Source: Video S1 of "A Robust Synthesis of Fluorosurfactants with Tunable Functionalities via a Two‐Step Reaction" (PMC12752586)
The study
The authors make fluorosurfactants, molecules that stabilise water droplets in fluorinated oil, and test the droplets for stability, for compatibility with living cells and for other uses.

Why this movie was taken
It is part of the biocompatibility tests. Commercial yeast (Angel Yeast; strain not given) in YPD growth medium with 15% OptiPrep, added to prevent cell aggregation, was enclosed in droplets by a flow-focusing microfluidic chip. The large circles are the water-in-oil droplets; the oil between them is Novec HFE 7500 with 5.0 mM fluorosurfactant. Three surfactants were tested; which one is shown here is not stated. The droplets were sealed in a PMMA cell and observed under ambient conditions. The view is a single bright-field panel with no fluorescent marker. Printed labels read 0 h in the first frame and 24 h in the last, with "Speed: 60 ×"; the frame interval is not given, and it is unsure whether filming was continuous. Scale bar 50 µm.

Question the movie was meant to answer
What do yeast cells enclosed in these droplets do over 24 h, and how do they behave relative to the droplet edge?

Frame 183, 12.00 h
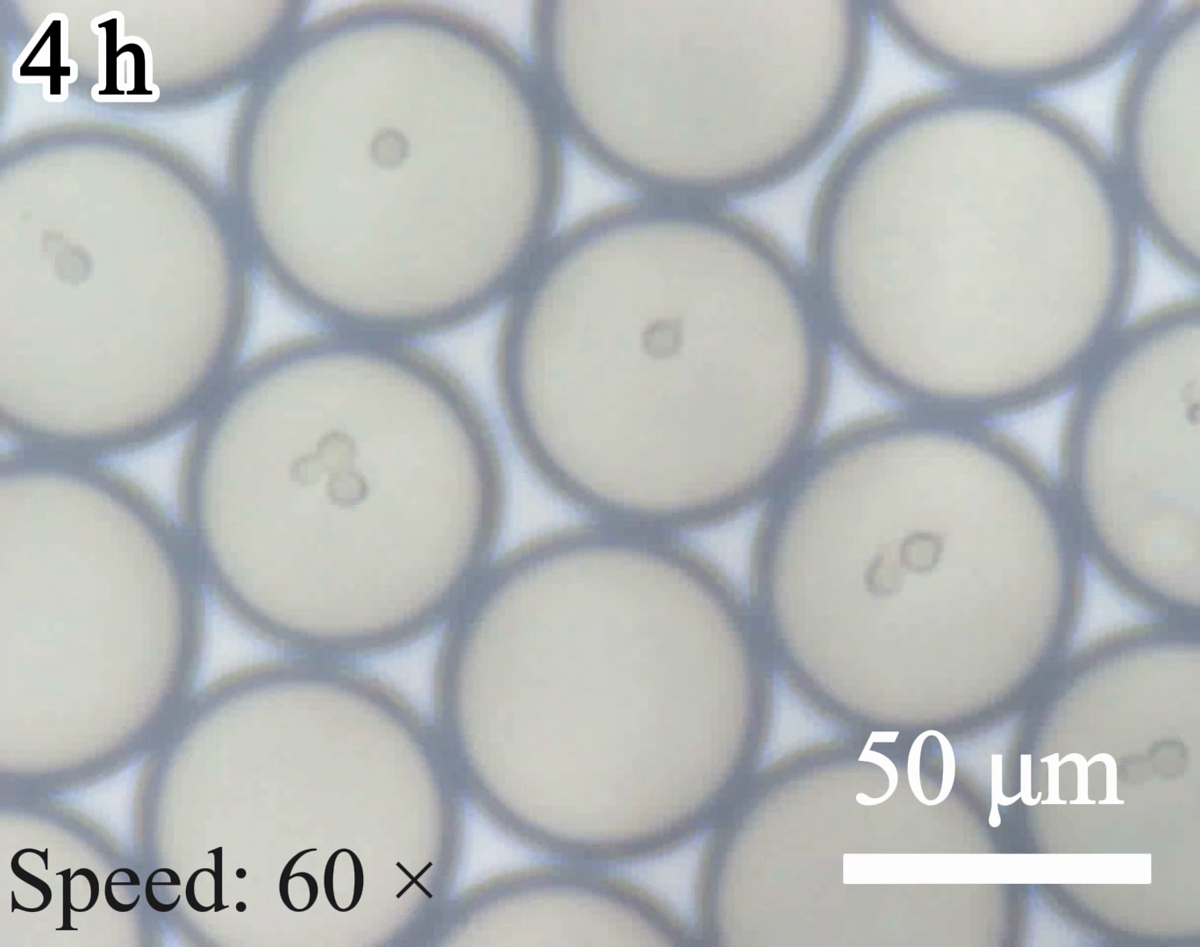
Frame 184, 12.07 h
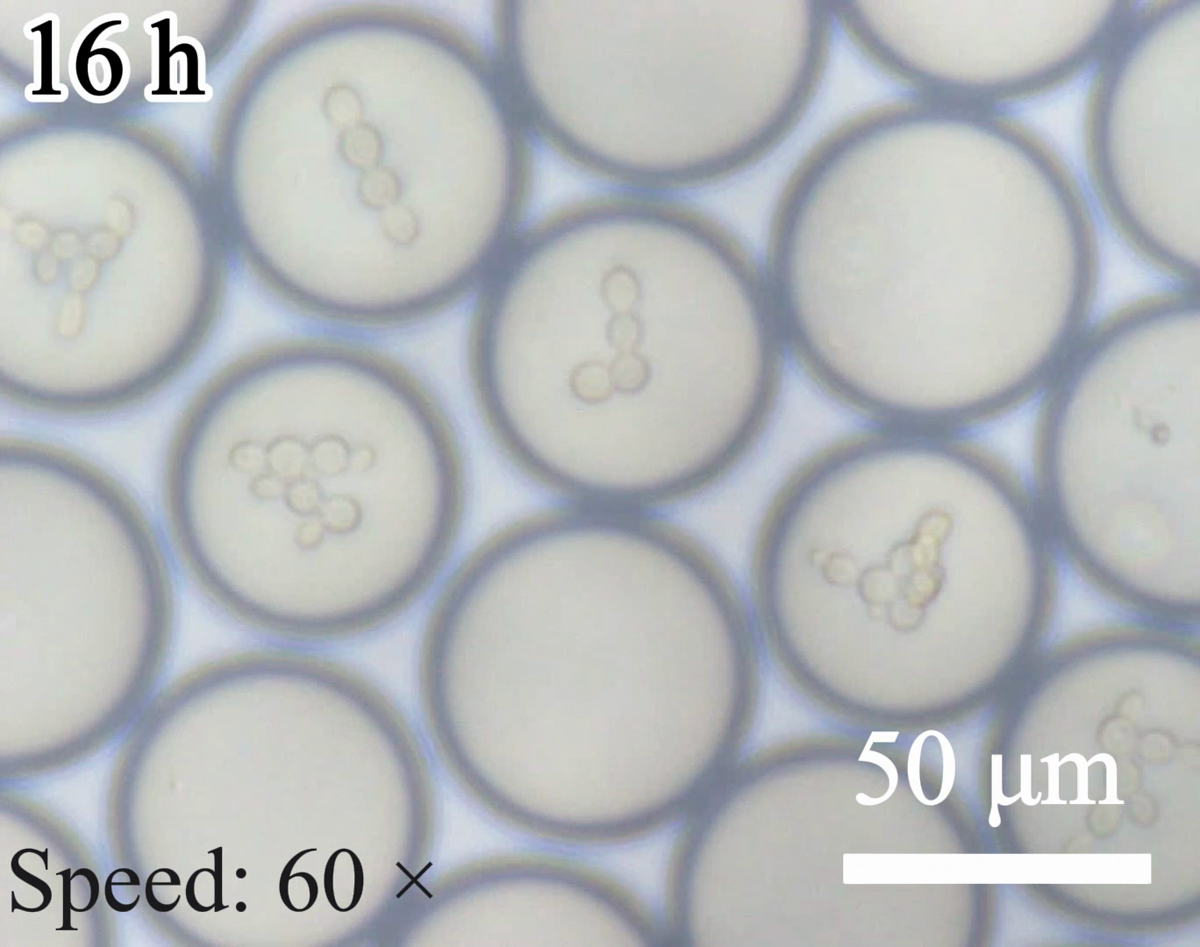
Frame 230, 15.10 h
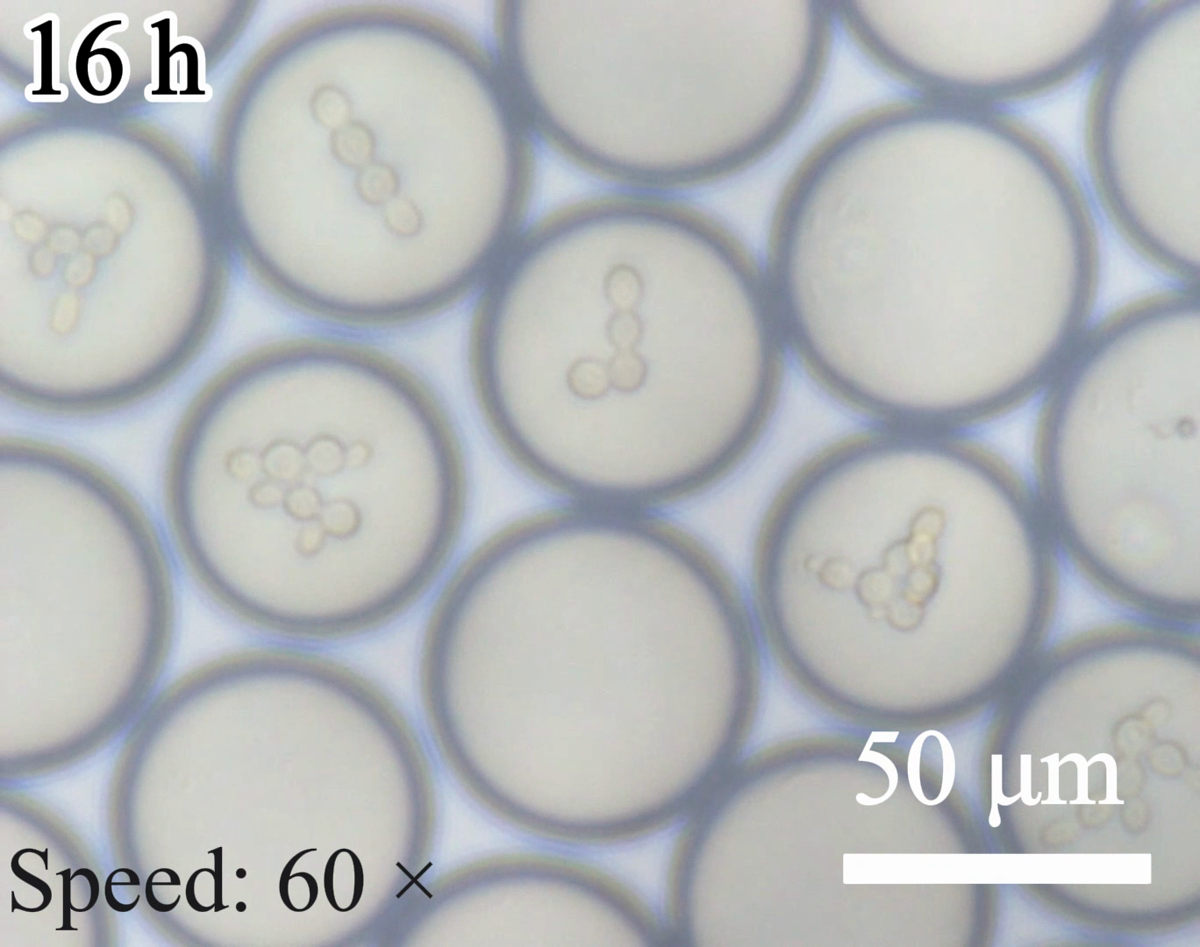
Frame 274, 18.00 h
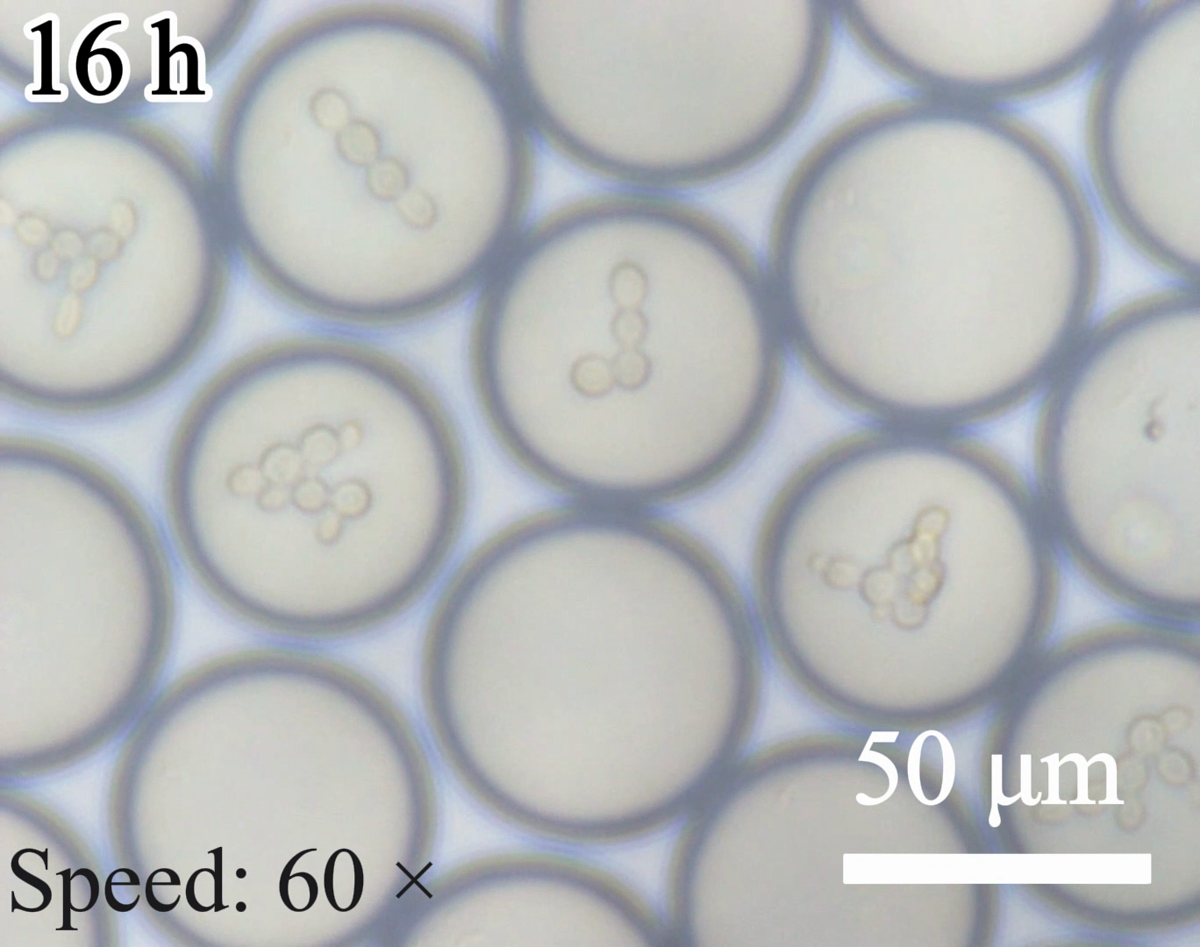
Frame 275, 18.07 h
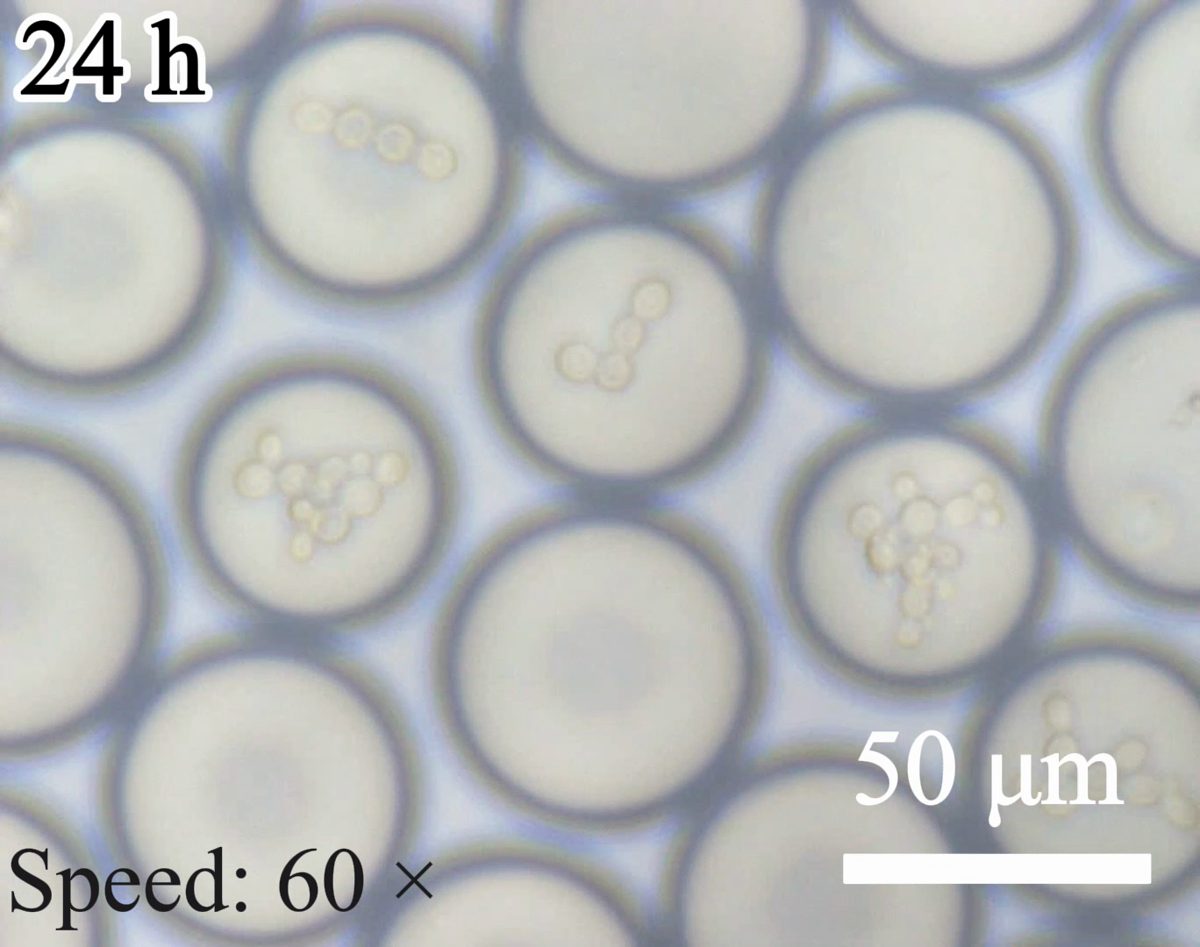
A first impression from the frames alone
Droplets shrink almost as much with stalled four-cell families as with growing ones. Seen: between 16 and 24 h droplets with four unchanged cells narrow about as much as those whose families grow (7–8.5% of diameter in the notes), while empties change little and none visibly swells. Established: yeast can ferment without adding biomass, and water crosses fluorinated oil down osmotic gradients. Inference: water loss may report sugar consumed rather than cells made. Glucose is a large share of YPD's osmolarity, so using all of it, with ethanol and CO2 leaving into the oil, could plausibly give the final loss of about 37–45% of volume. Low-yield fermentation could let even four cells use most of the sugar, which weakens Note 9's argument that they were too few to be nutrient-limited. Unswollen empties still require a water sink such as evaporation. Droplet diameter could serve as a label-free metabolic readout.

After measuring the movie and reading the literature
Drops with resting yeast shrink like growing ones
Between 16 and 24 hours, two of two measured droplets whose four yeast cells had stopped dividing lost about a fifth of their volume, as did two of two droplets whose yeast kept multiplying, while five empty neighbours lost about a twentieth; the cause was not tested, but it fits the known effect in which cells use up dissolved food and water leaves the droplet.

The deciding tests (killed cells, sugar and ethanol assays, a non-metabolised osmolyte, viability, hourly imaging) do not exist in these files, and the one still figure of the experiment, Figure S13, could not be displayed. What follows is a sound size measurement with an untested cause.

Yeast sealed in roughly 47 um droplets were filmed in four short clips labelled 0, 4, 16 and 24 h. Between 16 and 24 h, 2 of 2 measurable droplets with four undivided cells lost 21-23% of volume, and 2 of 2 with growing families lost 21-22%; 5 of 5 empties lost 3.5-6.5% and none swelled. A second edge definition gives the same equality. Averaged images show no new buds in the two four-cell families, while the others go from about 8 to 12-13 cells by eye. Two further occupied droplets at the frame edge could not be measured.

The equality belongs to the last interval only. From 4 to 16 h the four-cell droplets lost 17-22% and the larger families 28-30%, so loss over the whole day still ranks with family size (38-39% against 45-47%). That goes against a clean separation of sugar used from cells made.

The likeliest cause is that cells remove dissolved sugar, products pass into the oil, and water follows. With assumed medium composition and fermentation rates, four cells could use the roughly 5 pmol of glucose in the time available. Relative to empties the larger families lost 39-40% and the smaller 31-33%, near an assumed ceiling of about 40%, as if the larger were running out and the smaller catching up. Slow relaxation after the sugar had gone would look the same, and the stalled cells may not be alive. Water loss per cell-hour differs about threefold between the two groups late on, so width would not be a simple meter. Unswollen empties need another sink, perhaps slow drying: cell-free bright droplets in the companion movies also narrowed by 3-4% over about 12 h.

The source paper's text, Figure 2 and supplement captions do not discuss size in the yeast test. The mechanism is established: the nearest paper opened, PMC9785555, says that nutrient depletion shrinks occupied droplets osmotically, and PMC8695039 says the same of E. coli. Both cite Boitard and colleagues 2012, which I could not open and recall as a yeast study of single-cell metabolism by droplet volume. A label-free droplet-size readout is therefore not new; what is left is a two-against-two example without controls.

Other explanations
1. Delayed relaxation (a variant of the same mechanism): sugar mostly used by 16 h, slow water permeation continuing afterwards. Gives similar late losses with inactive stalled cells. About 30%; needs hourly widths or an assay, unavailable.
2. Evaporation alone. 5 of 5 empties lost far less than 4 of 4 occupied droplets from similar starting sizes. Under 5% as the whole cause; plausible as the sink, since cell-free bright droplets in s003 and s004 also shrink. Against simple uniform drying there: the dim class in s004 rose from 88.0 to 91.2 px, though that class mixes populations as dye spreads.
3. Optical artefact. Focus differs at 24 h, but two edge criteria agree and empties in the same frames change little. Under 3%.
4. Hidden growth taking up water. No new bud in 2 of 2 stalled families; four cells of about 7 um occupy under 1 pL against 9-11 pL lost. Under 5% as the cause, but small enlargement in A is not excluded.
5. Cell-released surface-active material, or spontaneous emulsification limited to occupied droplets. The paper reports nanodroplets for one surfactant; the one used here is unstated. About 15%; untested.
6. Stalled cells dead. Viability was not tested; compatible with rival 1 and part of its probability.

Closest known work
Nearest opened: PMC9785555. It states that nutrient depletion by bacteria drives water from occupied to empty droplets, so occupied ones shrink and empties swell, citing Boitard 2012 and Geersens 2022 ('Growth-associated droplet shrinkage'). Same: occupied-specific shrinkage attributed to metabolism. Differs: bacteria, different oil and surfactant, no comparison of stalled and growing families; here empties did not swell.
PMC8695039 (opened): E. coli metabolism alters osmotic balance and shrinks droplets at rates depending on strain and cell concentration, citing Boitard.
PMC4735829 (opened): in fluorinated emulsions the dispersed phase is eventually transported to balance osmotic differences; cites Boitard 2012 and Hofmann 2012 (droplets as label-free sensors).
PMC11356446 (opened): yeast in Novec 7500 droplets; the only shrinkage passage returned concerns oil evaporation.
PMC7697390 (opened): bacterial gas crosstalk; nothing relevant in the words searched.
Boitard et al. 2012 PNAS, PMC3358915: not openable; title confirmed in a check. From memory only: yeast, water flux to empties, maintenance energy of single cells. Geersens 2022: not opened (a guessed id failed).
Left as new: only a 2-versus-2 example of equal late shrinkage in stalled and growing yeast families.

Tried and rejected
Threshold sizing of fluorescent droplets depends on brightness and was replaced by edge fits; those bright and dim classes mix as dye spreads, so only the bright-class trend is used. Dim-class values were 102.6 to 98.8 px in s003 and, from 3 h, 88.0 to 91.2 px in s004. Single-frame cell outlines were too blocky; registered 20-frame averages replaced them after a script error. Droplets E and F were excluded for unreliable fits. The per-cell-hour table assumes exponential growth between clips and by-eye counts: indicative only.

